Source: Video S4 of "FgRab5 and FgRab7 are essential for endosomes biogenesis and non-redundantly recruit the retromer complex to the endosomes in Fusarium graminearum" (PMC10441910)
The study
The authors work with the wheat pathogen Fusarium graminearum, a filamentous fungus, and ask how the retromer complex (a protein-sorting complex with the subunits Vps35, Vps29, Vps26, Vps5 and Vps17) relates to the fungus's Rab GTPases. They image GFP-tagged retromer subunits in strains each lacking one Rab gene.

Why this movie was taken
It is one of a set of live recordings of FgVps17-GFP or FgVps35-GFP in the wild-type strain PH-1 and in three Rab deletion mutants. This one shows FgVps17-GFP (green; the sorting nexin subunit Vps17) in a living hypha of the ΔFgrab5B deletion mutant. Single panel, one channel, laser confocal microscopy; the methods say images are from a single focal plane unless noted. 58 frames, about 1 s apart, with the printed clock running from 0 to about 57.8 s. Scale bar 10 µm.

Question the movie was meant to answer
How is FgVps17-GFP distributed inside the hypha when FgRab5B is missing, and does that distribution change over about a minute?

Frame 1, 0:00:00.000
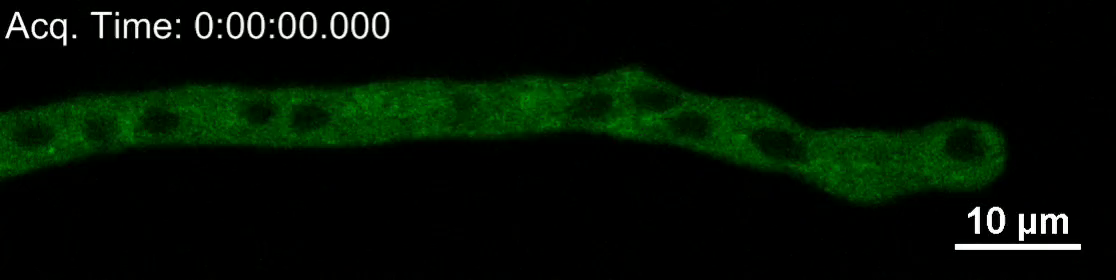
Retromer sorts cargo at endosomes in this Fusarium graminearum hypha. In fungi generally, the sorting nexins Vps17 and Vps5 pair through BAR domains that bend membrane, and bind the endosomal lipid PI3P through PX domains. The Vps35-Vps29-Vps26 trimer selects receptors, and the coat carries them in tubules back toward the Golgi, sparing them from the vacuole. In other work on this fungus, FgVps17-GFP is punctate and overlaps FM4-64-stained early endosomes (PMC8689521). Rab5 GTPases mark early endosomes, and in other systems active Rab5 recruits the Vps34 complex that makes PI3P (PMC7946940), so losing FgRab5B could leave Vps17 with fewer membrane sites to hold it. F. graminearum has two Rab5 isoforms (PMC7418515), so the remaining one might compensate in part.

At the start, the mutant holds most FgVps17-GFP in the cytosol. The signal fills the hypha up to its rounded end, with fine grain and a few specks, the clearest about 0.6 µm wide beside the rearmost compartment, but no distinct population of bright puncta. The protein is therefore present but mostly not concentrated on endosomes. Oval compartments about 2–4 µm across exclude it, including one close to the rounded end; these are probably vacuoles or nuclei, which one unlabelled channel cannot separate. A single plane could miss puncta above or below, and one frame cannot show whether the specks are carriers or noise. The next minute should test that.

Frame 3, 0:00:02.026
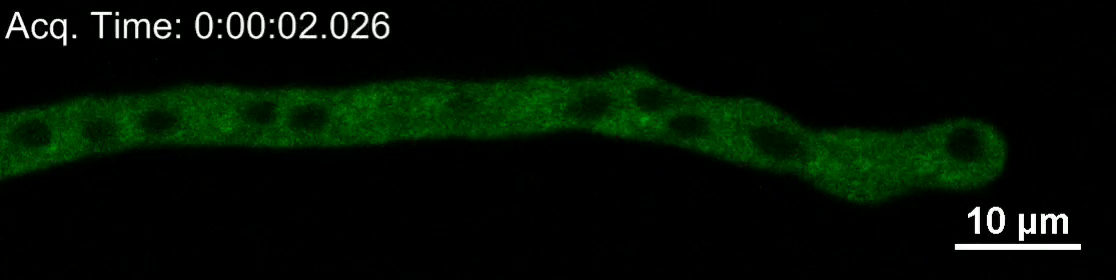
FgVps17-GFP stays mostly cytosolic over these two seconds: the mutant assembles no new population of bright puncta, and the fine grain reshuffles from frame to frame, as expected of diffuse protein plus detector noise. One faint speck, near the excluded compartments far behind the rounded end, keeps roughly the same place throughout. A second faint spot among the cluster of compartments at the bend also recurs. Noise would rarely return to the same spot, so these may be weak residual assemblies on endosomes, though neither travels like a carrier here. If so, a little Vps17 may still reach membrane without FgRab5B, but this interval is too short to be sure.

The excluded compartments keep their places but change outline slightly; one at the bend goes from elongated to rounder, and a faint one mid-hypha fades in and out. They probably deform or drift through the focal plane, which would suit pliable vacuoles but does not rule out nuclei.

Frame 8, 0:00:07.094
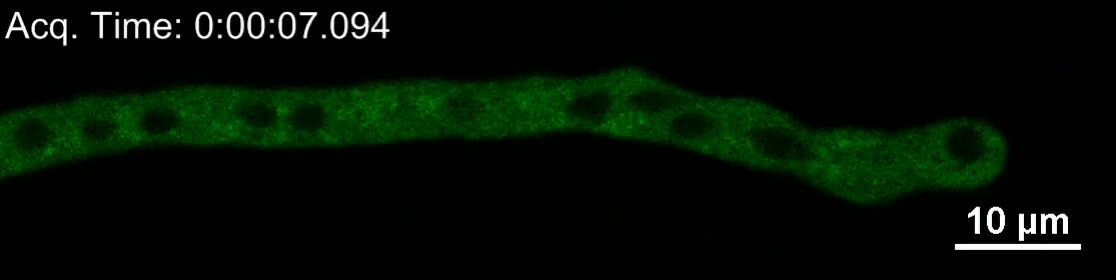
The mutant keeps most FgVps17-GFP in the cytosol through seven seconds, but two small specks outlast the grain. One, about 0.6 µm wide, sits against the rearmost compartment, and another lies between the compartments at the bend. Both stay within a fraction of a micrometre and usually reach 1.5 times the surrounding cytosol or more, though the rear one dips for single frames. Noise would not return so often to the same places, so these are probably weak Vps17 assemblies on endosomes that are tethered or idle. Some Vps17 may therefore still reach membrane without FgRab5B, but the two specks hold little of the protein and neither travels as a carrier. A sizeable population of bright endosomes should have appeared by now. This fits poor membrane recruitment, though the movie cannot say whether PI3P or another membrane cue is limiting.

The cytosolic signal is uneven: a slightly brighter, cloudy patch a few micrometres wide ahead of the paired mid-hypha compartments shifts in texture but never condenses into a spot. Unlabelled organelles that exclude the protein probably create this mottling as they move through the plane.

The compartment at the upper bend, rounder at two seconds, is flattened and faint again. Its shape change therefore reverses, consistent with a pliable vacuole or movement through focus.

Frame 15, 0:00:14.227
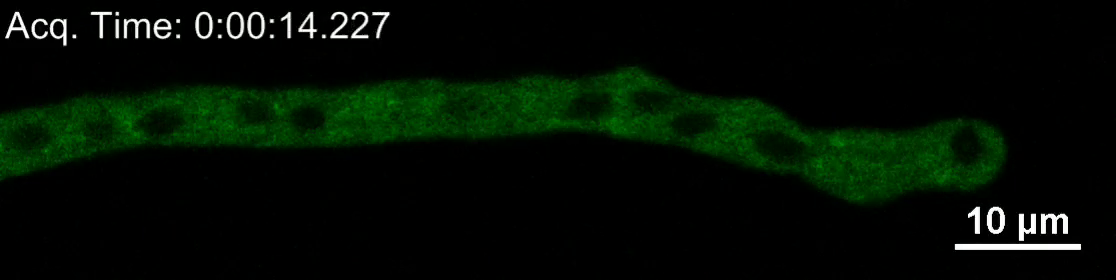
The two stationary specks fade between 7 and 14 seconds, the bend one by about 9 s and the rear one by about 11 s, and neither visibly moves away. Each probably lost its Vps17 or drifted out of the focal plane, so the mutant's few candidate endosomal assemblies last around ten seconds in view and are not replaced by a larger population. FgVps17-GFP otherwise stays cytosolic from the rear of the hypha to the rounded end, and no carrier travels or splits off.

Two weaker concentrations remain. The gap between the paired mid-hypha compartments stays modestly brighter than the general cytosol in most frames, and so does the hyphal margin beside the bend compartments. Cytosol lying where fewer organelles exclude the protein could produce both, and so could weak binding to small membranes crowded there. A cytosolic protein would probably diffuse across several micrometres within about a second, so such lasting unevenness more likely reflects organelles or binding sites than local build-up of free Vps17.

The excluded compartments shift little along the hypha, so there is no obvious bulk cytoplasmic flow that could have swept puncta out of view. The rearmost one is flatter and a neighbour somewhat broader, while the faint mid-hypha one again comes and goes, all consistent with soft organelles or small movements through the focal plane.

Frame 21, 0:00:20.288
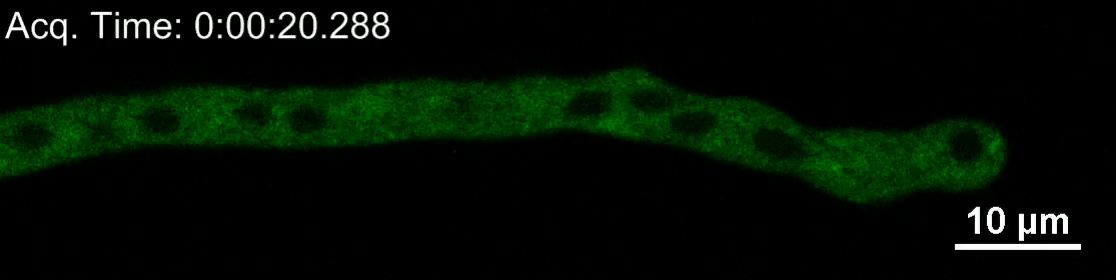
FgVps17-GFP stays mainly cytosolic through 20 seconds, with no bright endosomal population and no carrier moving along the hypha. The clearest concentration now lies at the hyphal margin beside the bend compartments, where a patch about 1 µm across reaches roughly 1.6–1.7 times the general cytosol between 15 and 18 s and stays in place. The gap between the paired mid-hypha compartments brightens briefly at 17 s, then falls back without a spot leaving it. Noise alone is unlikely to return to these two places. Weak Vps17 binding to stationary membranes could explain them, but so could pockets of cytosol with fewer excluding organelles. Even if they are endosomes, they hold little of the protein, so the mutant's Vps17 pool remains largely off membranes.

A small brightening appears at 20 seconds in the cytosol between the end compartment and the rounded wall. It may be weak binding there or simply a fuller sample of that thin layer of cytosol, and one frame cannot separate them.

The upper-bend compartment is distinct again, continuing its reversible changes, while the others largely hold position.

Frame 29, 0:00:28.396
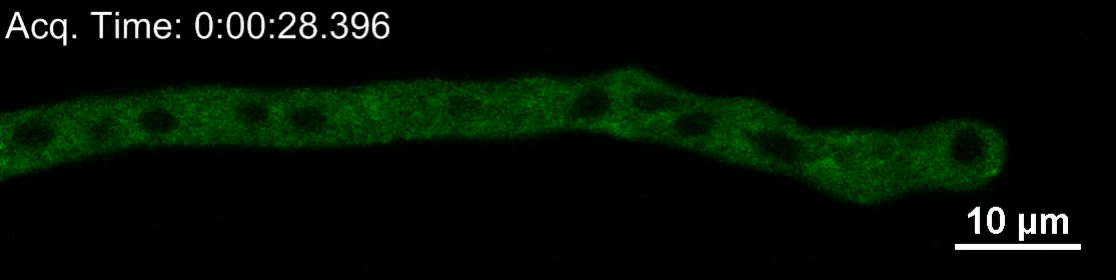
FgVps17-GFP remains mostly cytosolic at 28 seconds, roughly halfway through the recording, with no bright endosomal population and no travelling carrier. Total signal has fallen by only about 12% since the start, a mild bleaching that could not hide such a population.

One new speck does form: from about 25 s a spot appears at the cell margin of the rounded end, ahead of its excluded compartment, and it is still there at 28 s at up to about 1.5 times the general cytosol. It flickers but keeps its place, so it is probably a weak Vps17 assembly on a stationary membrane rather than noise. The cytosol in front of the end compartment also stays somewhat brighter than at the start, which could be sampling of that thin layer.

The broadest unevenness is the cloudy patch, about 3 µm across, ahead of the paired mid-hypha compartments. It keeps nearly the same place, softens around 25 seconds and is clearer at 27, but never sharpens into a spot or moves off. A second area, just ahead of the elongated compartment at the entry to the swollen region, is now about 20% brighter than the general cytosol, up from about 10%. Freely diffusing protein should even out within seconds, so something local probably maintains both: fewer excluding organelles, or weak binding to a cluster of membranes.

The faint mid-hypha compartment becomes clearer from about 24 seconds without shifting along the hypha, probably by moving in focus.

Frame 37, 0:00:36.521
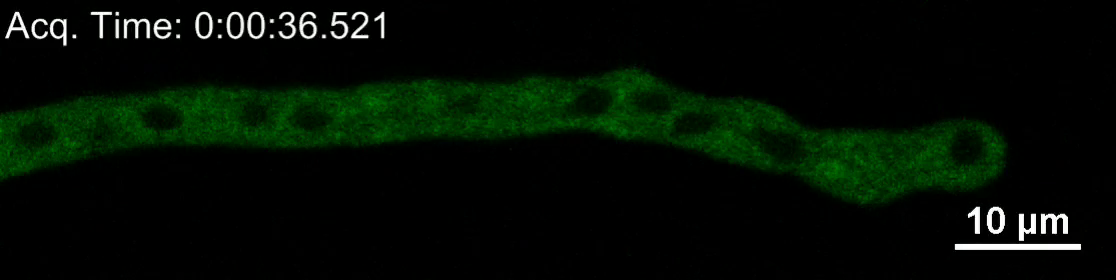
FgVps17-GFP stays mainly in the cytosol through 36 seconds, and no carrier travels. The speck at the margin of the rounded end fades in place by about 33 s, some eight seconds after it appeared, which probably means that its Vps17 dispersed or its membrane left the focal plane. As it goes, a narrow bright spot appears at 35.5 s between the two compartments at the bend and is still there at 36.5 s. The mutant may thus make occasional weak, stationary Vps17 assemblies, a few at a time, instead of a standing endosomal population.

The protein builds no continuous rim around the excluded compartments, even the sharply outlined one at the hyphal end. The mutant therefore does not appear to have moved Vps17 from endosomes onto the surface of these organelles, whether they are vacuoles or nuclei.

The cloudy patch ahead of the paired compartments persists, and the area ahead of the elongated compartment grows slightly stronger, to nearly 30% above the general cytosol. The arrangement of unlabelled organelles could cause both; a gradual gain in one place would also suit weak binding to membranes gathering there.

The faint compartment near the rear becomes clearer around 31–33 seconds, then fades, while its neighbours hold position. It probably drifts through the focal plane, again without bulk flow.

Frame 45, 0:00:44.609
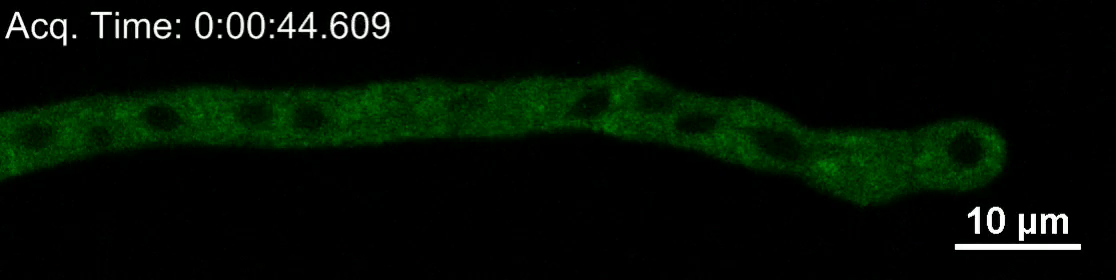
FgVps17-GFP stays largely cytosolic through 44 seconds, and the mutant recovers no population of bright, mobile endosomes. Its clearest change is local and slow: the area just ahead of the elongated compartment, at the entry to the swollen region, keeps strengthening and now stands about a third above the general cytosol. It spreads over 1–2 µm and does not move. Bulk flow is absent, and the rest of the swollen region does not brighten with it. Membranes that bind Vps17 weakly may be gathering there, or excluding organelles may be leaving that spot.

The narrow spot between the two bend compartments also persists, at roughly 1.3–1.7 times the general cytosol, and holds its place. A stationary, weakly labelled endosome fits this well, although cytosol in the gap between organelles could contribute. Smaller specks within the cloudy patch ahead of the paired compartments, and near the hyphal margin below it, flare and vanish. They could be noise or very brief membrane contacts; none would hold much of the Vps17 pool.

The forward member of the mid-hypha pair changes from oval to rounder, while the faint mid-hypha and upper-bend compartments lose contrast and the small rear one becomes clearer. These organelles probably deform or move through focus independently, without bulk flow.

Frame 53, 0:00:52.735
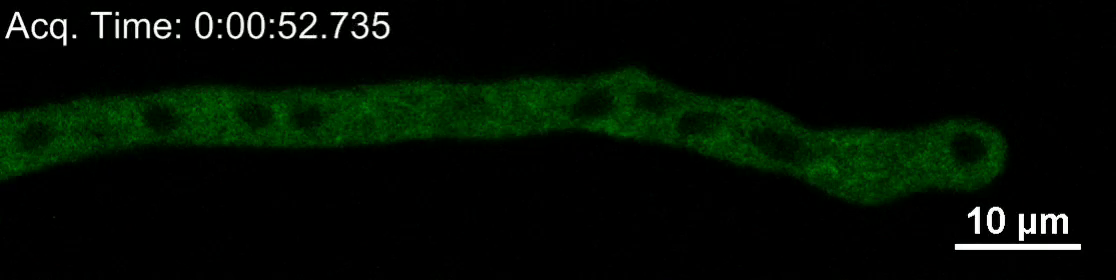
The mutant's FgVps17-GFP remains mostly cytosolic through 52 seconds, but the area just ahead of the elongated compartment reaches its brightest, about 40% above the general cytosol between 45 and 51 s, and then weakens. It stays in place and sheds no carrier. A cluster of membranes holding a little Vps17 could assemble and disperse in this way, and so could organelles moving out of that spot and back. It is the strongest local change in the hypha, yet it involves only a small share of the protein.

The spot between the bend compartments lasts until about 48.7 s and is gone a second or two later, having stayed put for some 13 s. That lifetime argues against noise and suits a tethered endosome losing its Vps17 or leaving the focal plane. No travelling carrier replaces it.

The patch ahead of the paired compartments stands out at 48 seconds as a brighter band across part of the hypha, then fades into the surrounding grain over about four seconds. Small organelles shifting around it could change how much cytosol the plane samples, though weak binding is not excluded.

The upper-bend compartment regains contrast while the small rear one fades, again without shared movement along the hypha, so these organelles probably change shape or focus independently.

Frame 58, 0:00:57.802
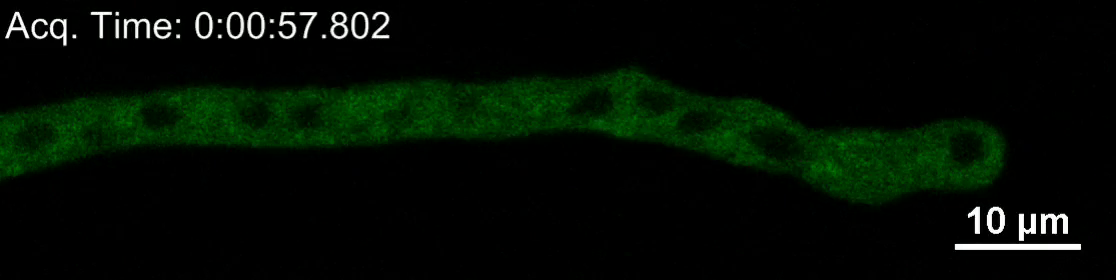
FgVps17-GFP ends the recording mostly dispersed in the cytosol, with no bright endosomal population or travelling carrier. The patch ahead of the paired compartments brightens once more at 53.7 s, about 2 µm wide, then weakens within about two seconds without a spot leaving it. The area ahead of the elongated compartment has dropped from its peak but remains about 30% above the general cytosol. Faint compartments near the rear and mid-hypha become clearer, again without bulk flow.

Over a minute, then, the mutant keeps a mostly cytosolic Vps17 pool and shows only a few weak, stationary concentrations. In the authors' wild-type recording, FgVps17-GFP instead crowds the hypha with bright puncta throughout a similar minute, some twentyfold denser by one measure of spot contrast. Losing FgRab5B therefore probably prevents Vps17 from being recruited to, or retained on, endosomes, though one hypha of each strain cannot settle it. Free GFP clipped from the fusion could also look diffuse; it would normally enter nuclei, so dark compartments would argue against it only if they are nuclei, which this channel cannot show.

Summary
Retromer recycles receptors from endosomes toward the Golgi. In fungi generally, Vps17 pairs with Vps5, binds PI3P and helps shape the carrier membrane, and in F. graminearum FgVps17-GFP normally marks early endosomes as puncta (PMC8689521). In other systems active Rab5 recruits the Vps34 complex that makes PI3P (PMC7946940), so losing one Rab5 could leave Vps17 with little membrane to hold it.

This ΔFgrab5B hypha keeps FgVps17-GFP mostly in the cytosol from 0 to 57.8 s. The protein fills the hypha to its rounded end and is excluded from oval compartments, either vacuoles or nuclei. It forms no bright endosomal population, travelling carrier or continuous rim around those compartments. A few weak specks do hold their place for several seconds: beside the rearmost compartment and at the bend for the first 8–11 s, at the margin of the rounded end from about 25 to 33 s, and between two bend compartments from about 35 to 49 s. An area at the entry to the swollen region strengthens slowly, from about 10% to 40% above the general cytosol by 45–51 s, then weakens. The compartments change outline or focus independently but largely hold position, so bulk flow is not carrying puncta away.

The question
Without FgRab5B, FgVps17-GFP is distributed diffusely through the cytosol, with a few weak, stationary concentrations. The overall pattern does not change over about a minute, although the concentrations come and go. The movie answers the descriptive question clearly for this hypha and focal plane. Signal falls about 17% overall, too little for bleaching to hide bright puncta.

The companion recordings support a role for FgRab5B. Wild-type FgVps17-GFP shows many bright puncta throughout, about 13 per 100 µm² against about 0.5 here by the same contrast measure, and the ΔFgrab5A hypha lies between at about 4. Each strain is represented by one hypha, and whether PI3P is limiting is not shown. Puncta outside the plane, carriers briefer than about 1 s and free GFP clipped from the fusion also remain possible.

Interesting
First, the area at the entry to the swollen region brightens more than any other part of the hypha. It could be weak Vps17 binding to gathering membranes or a pocket losing its excluding organelles. My confidence in the change is high, and in binding only low to moderate. Co-imaging an endosomal marker and an inert cytosolic red protein would separate these.

Second, FgVps35-GFP in the same mutant background keeps spots and bright clusters beside the dark compartments, so some membrane sites for retromer may survive without FgRab5B. In rice blast, Vps35 is recruited by the Rab7 homologue while Vps17 reaches endosomes independently of the Vps35 subcomplex (PMC7814966), so the two may depend on Rab5 differently. I am confident of the difference between these two hyphae but not that it is general. Both tags in one strain, with a PI3P probe, would test it.

Third, the rounded end extends by less than 0.1 µm over 57.8 s, whereas the wild-type tip extends about 1 µm and the ΔFgrab5B hypha with FgVps35-GFP nearly 4 µm. Loss of FgRab5B therefore does not by itself stop growth, and this end is probably resting or not a growing tip. Retromer traffic might differ in a resting hypha, so the FgVps17 result should be repeated in extending tips of the mutant.

